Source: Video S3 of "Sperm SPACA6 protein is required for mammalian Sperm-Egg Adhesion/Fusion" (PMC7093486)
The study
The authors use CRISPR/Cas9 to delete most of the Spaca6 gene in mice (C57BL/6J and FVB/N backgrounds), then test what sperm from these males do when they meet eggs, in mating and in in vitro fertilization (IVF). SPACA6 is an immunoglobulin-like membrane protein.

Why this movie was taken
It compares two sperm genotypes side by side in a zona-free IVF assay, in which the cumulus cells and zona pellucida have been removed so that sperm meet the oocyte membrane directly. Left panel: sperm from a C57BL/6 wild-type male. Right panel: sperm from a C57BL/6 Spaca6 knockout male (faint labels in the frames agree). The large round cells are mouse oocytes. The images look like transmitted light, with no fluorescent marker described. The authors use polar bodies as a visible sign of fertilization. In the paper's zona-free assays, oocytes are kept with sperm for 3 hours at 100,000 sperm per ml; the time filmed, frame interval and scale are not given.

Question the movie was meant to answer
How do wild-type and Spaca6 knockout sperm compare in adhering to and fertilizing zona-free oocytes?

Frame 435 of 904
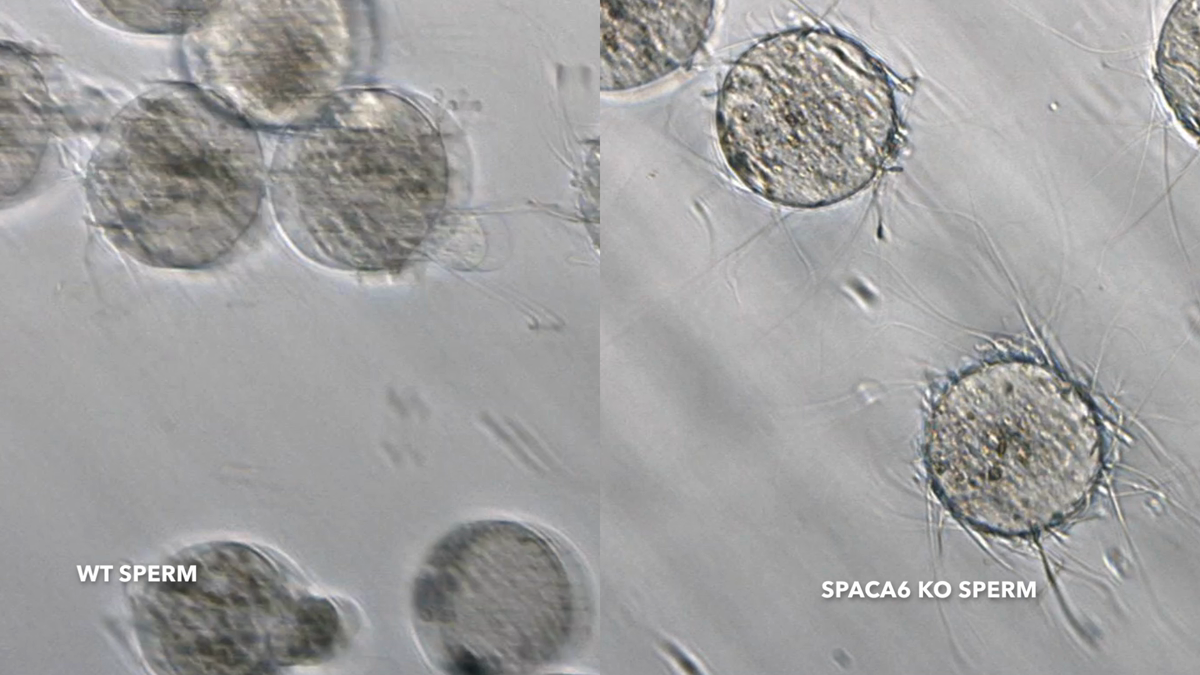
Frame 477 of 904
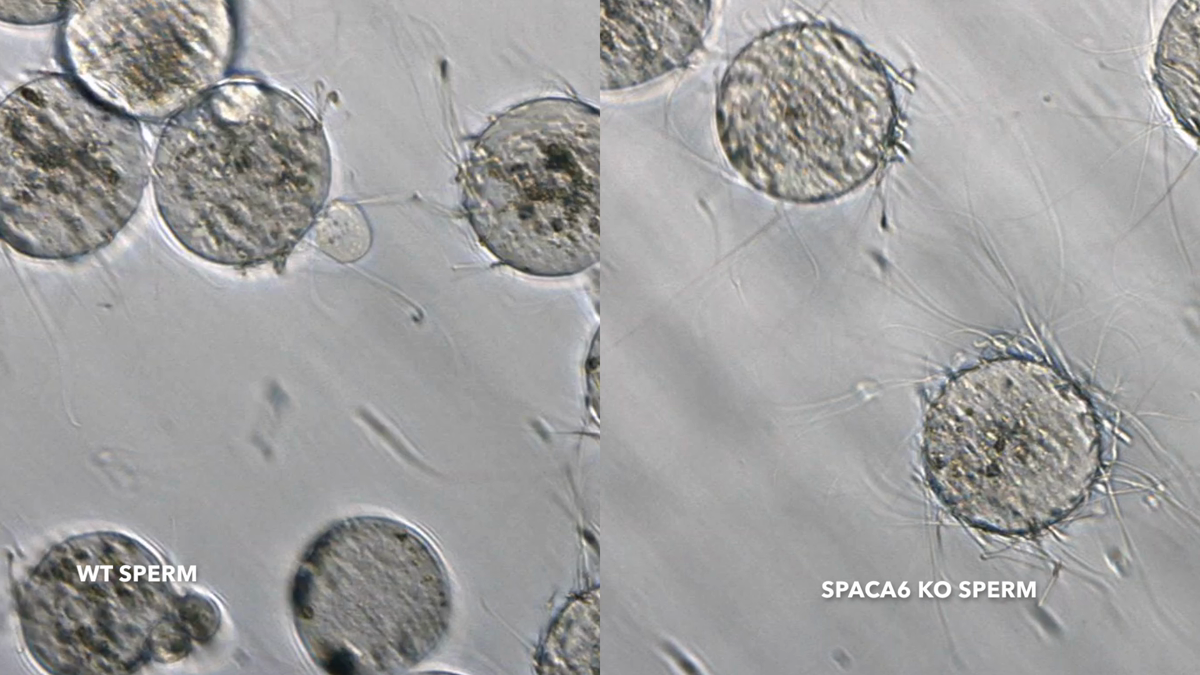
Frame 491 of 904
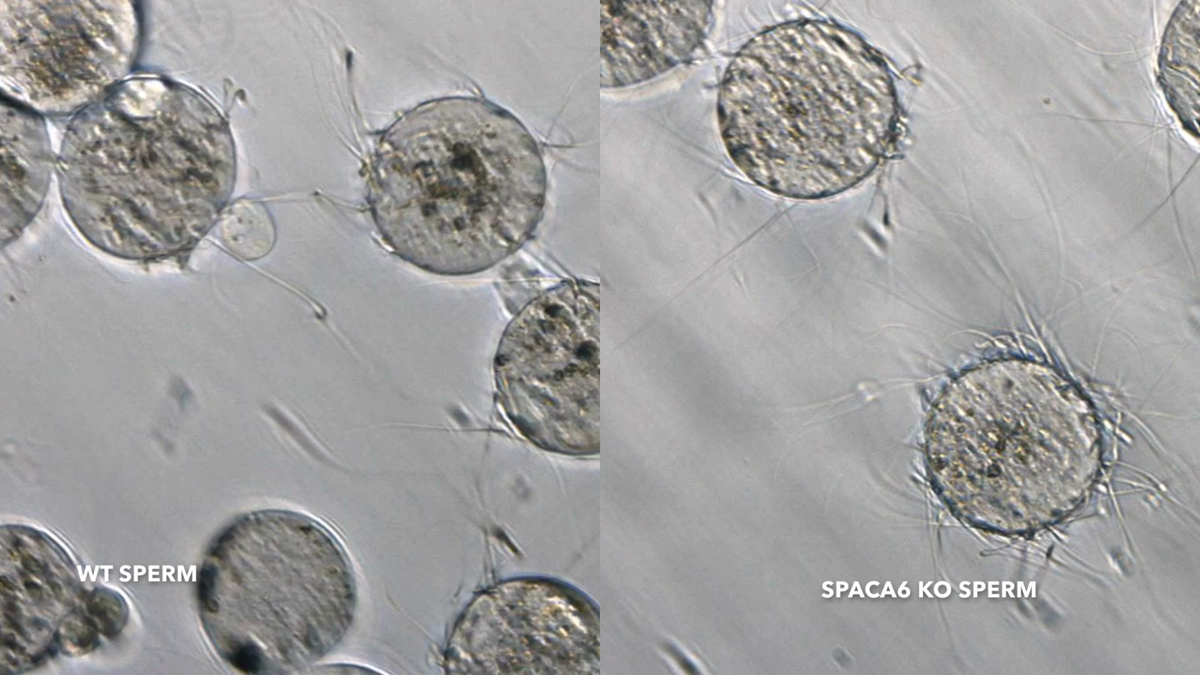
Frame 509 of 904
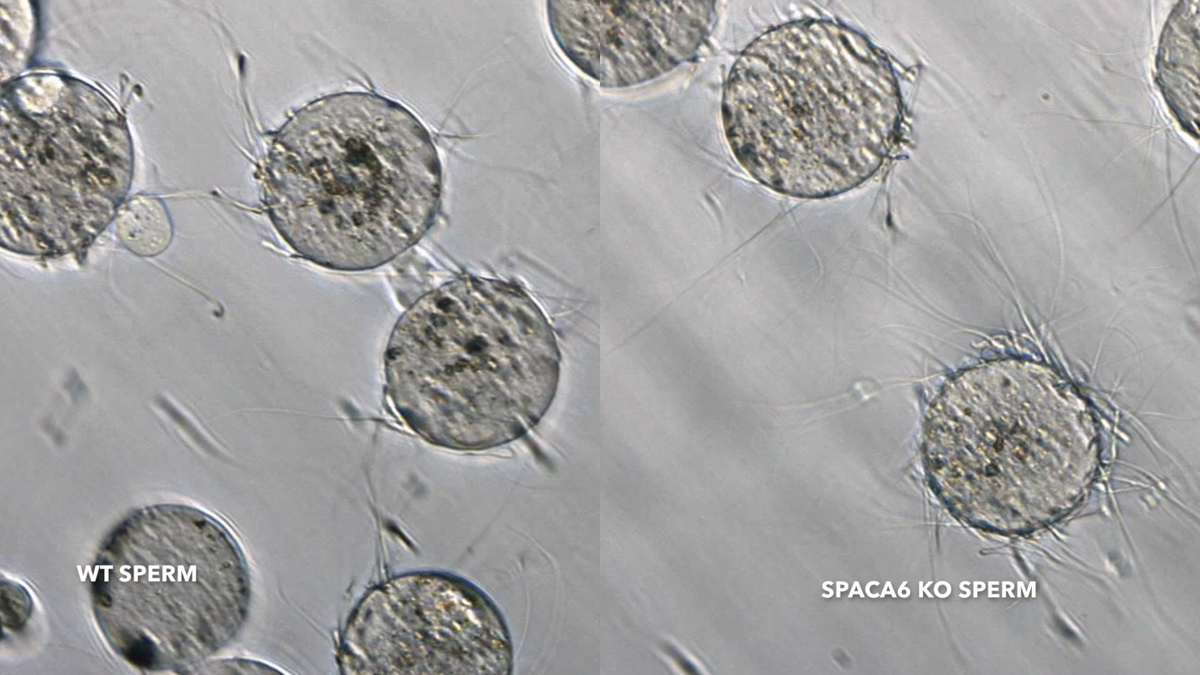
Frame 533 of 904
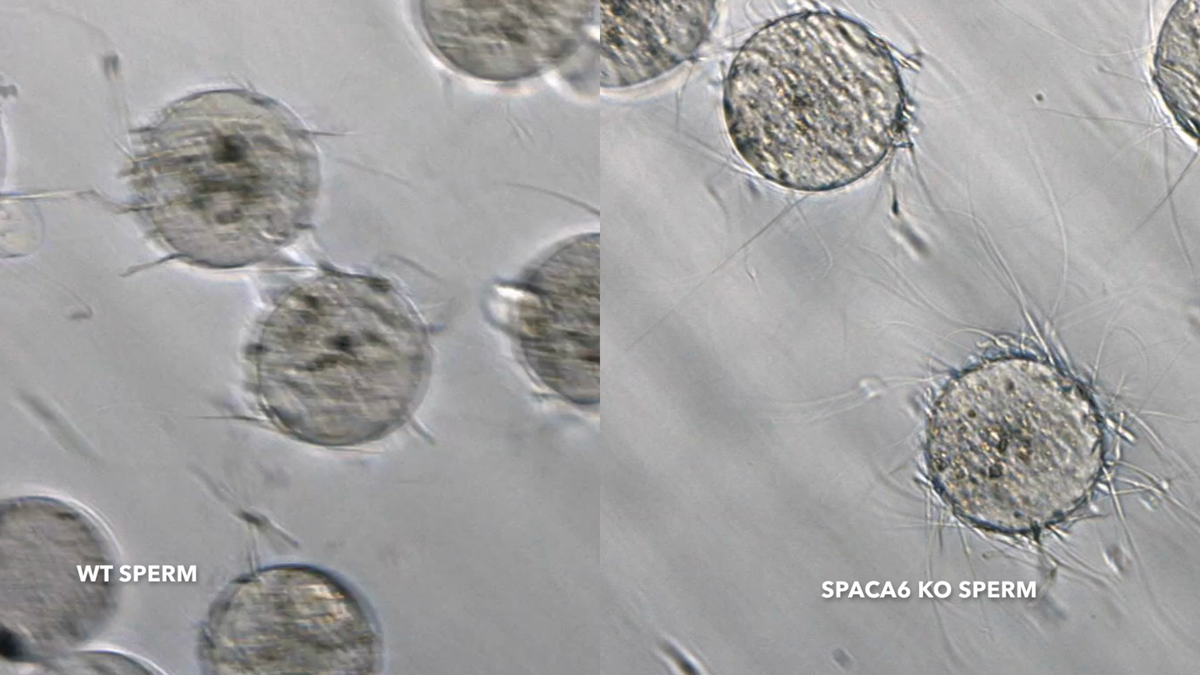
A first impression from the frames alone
Spaca6-null sperm crowd one egg more densely than any wild-type egg seen, as if sperm that cannot finish fusion keep accumulating. Seen: once in focus, the lower knockout egg carries a nearly continuous fringe of tails and apparent heads that lasts to the end. Wild-type eggs in full view carry thinner, scattered cover. Known from other work: JUNO is lost from the egg membrane after fertilization (cited in the notes), so a fertilized egg accepts fewer sperm. Inference: eggs that stay unfertilized may keep their receptor and go on collecting sperm, so a fusion block could look like stronger binding. Against this, the upper knockout egg is much less covered, local sperm number is unknown, and some tails are not held by the head.

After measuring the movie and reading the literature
One knockout-sperm egg is crowded; cause unproven
One egg mixed with Spaca6-lacking sperm carries more attached tails than six eggs mixed with normal sperm, but its neighbour does not, the fringe does not grow during the film, and the suggested reason (an unfertilized egg never puts up its block to further sperm) is already in print for other fusion-defective sperm.

What would decide the cause cannot be run here: there is no stain for fusion or JUNO, no count of sperm heads over three hours, and no zona-free movie to compare with. What follows is about one field per genotype.

A mouse egg stripped of its zona lets sperm reach the membrane directly. Wild-type sperm bind and one or two fuse; Spaca6-null sperm bind but do not fuse. The first reader saw one egg more crowded with null sperm than any wild-type egg, and proposed that an unfertilized egg keeps its receptor and goes on collecting sperm.

The crowded egg is real. Counting ridges crossed just outside the rim gives about 37, against 18-25 for five wild-type eggs and 0-11 for empty background. It stays ahead of all six measured wild-type eggs at four thresholds. But it is 1 of 2 measured knockout-panel eggs in focus: the other scores 24, inside the wild-type range. And a sixth wild-type egg, half visible, scores 33-34 when scaled up, nearly level at the lowest threshold (41 against 42). On the densest half-circle, which needs no scaling, the crowded egg leads 22 to 15. So dense cover also occurs with normal sperm.

The word accumulate is not supported. The count is flat from frame 435 to the end (37.7, then 36.7), and the fringe is already present, out of focus, in frame 1. The clip's real duration is unknown. Local sperm number could not be settled either.

The source paper says both kinds of sperm adhere, and counts fused sperm, not bound sperm (Fig 6; supplement). It reports accumulation only inside the zona (Fig 5), explained by an absent cortical reaction.

The proposed mechanism is in print: Dcst1- and Dcst2-null sperm bind the egg membrane in greater number, attributed to the missing membrane block to polyspermy. For Spaca6 itself, two groups found no excess at 30 minutes: 8.4 against 8.3 per egg, and no apparent difference.

Variation between eggs and in sperm supply is the likeliest cause (0.65); a missing membrane block is plausible but untested (0.25). The one open point is a late excess, after hours, for Spaca6-null sperm. Head-bound counts at 30 minutes and 3 hours, matched for motile sperm, with fusion and JUNO staining, would decide it. Seen: one densely covered egg, stable in time. Inferred: everything about why.

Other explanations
1) Missing membrane block: unfused eggs keep accepting sperm. For: direction fits one egg; in the paper about 97% of WT zona-free eggs are fertilized and 0 of 84 with KO sperm (Fig 6c); polar-body-like bodies are visible in the WT panel; the same argument is printed for Dcst1/2-null sperm. Against: 1 of 2 KO eggs is at WT level; no growth in the clip; no JUNO or fusion stain. 0.25 as a real contributor. 2) Focus or egg height: before frame 435 a dark defocused rim thickens the margin; from 435 the egg is in focus and the excess persists at 30-38 px (34.0 against 10.9-20.3 for WT a-d and f, but 27.5 for WT e), so focus alone does not explain it. 0.05. 3) SPACA6 loss directly strengthens adhesion: no support, and published binding is equal. 0.05.

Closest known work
Nearest: PMC8989947 (opened): Dcst1- and Dcst2-null mouse sperm on zona-free eggs, more acrosome-reacted sperm bound (3.27 control, 7.34 and 4.74), explained in print by absence of the membrane block to polyspermy. Same idea, counted, different genes, 30-min binding test. PMC7261011 (opened): Spaca6-null sperm, 1e5 per ml, 30 min, 8.4 against 8.3 bound per egg; same gene, no excess. PMC8790511 (opened): Spaca6, Sof1, Tmem95, Fimp mutants, no apparent difference in total bound or acrosome-reacted fraction at 30 min. PMC7295574 (opened): Tmem95-null, 30 min, equal binding. Left as new: only whether Spaca6-null sperm show a late (hours) excess, which this movie does not establish.

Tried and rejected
First automatic circle fit was off several eggs and discarded; refitted and checked by eye. Two bad fits (WT b frame 567, WT e frame 181) dropped. Local sperm number as cause: detector mixed tails, bound sperm and debris, inconsistent result, undecided. Accumulation in the clip: none found, real duration unknown. Threshold and densest-half checks: ranking of the lower KO egg survives, but half-visible WT egg e nearly matches it when scaled up. Searches on Cd9-null eggs and the membrane block gave no bound-sperm count I could use.

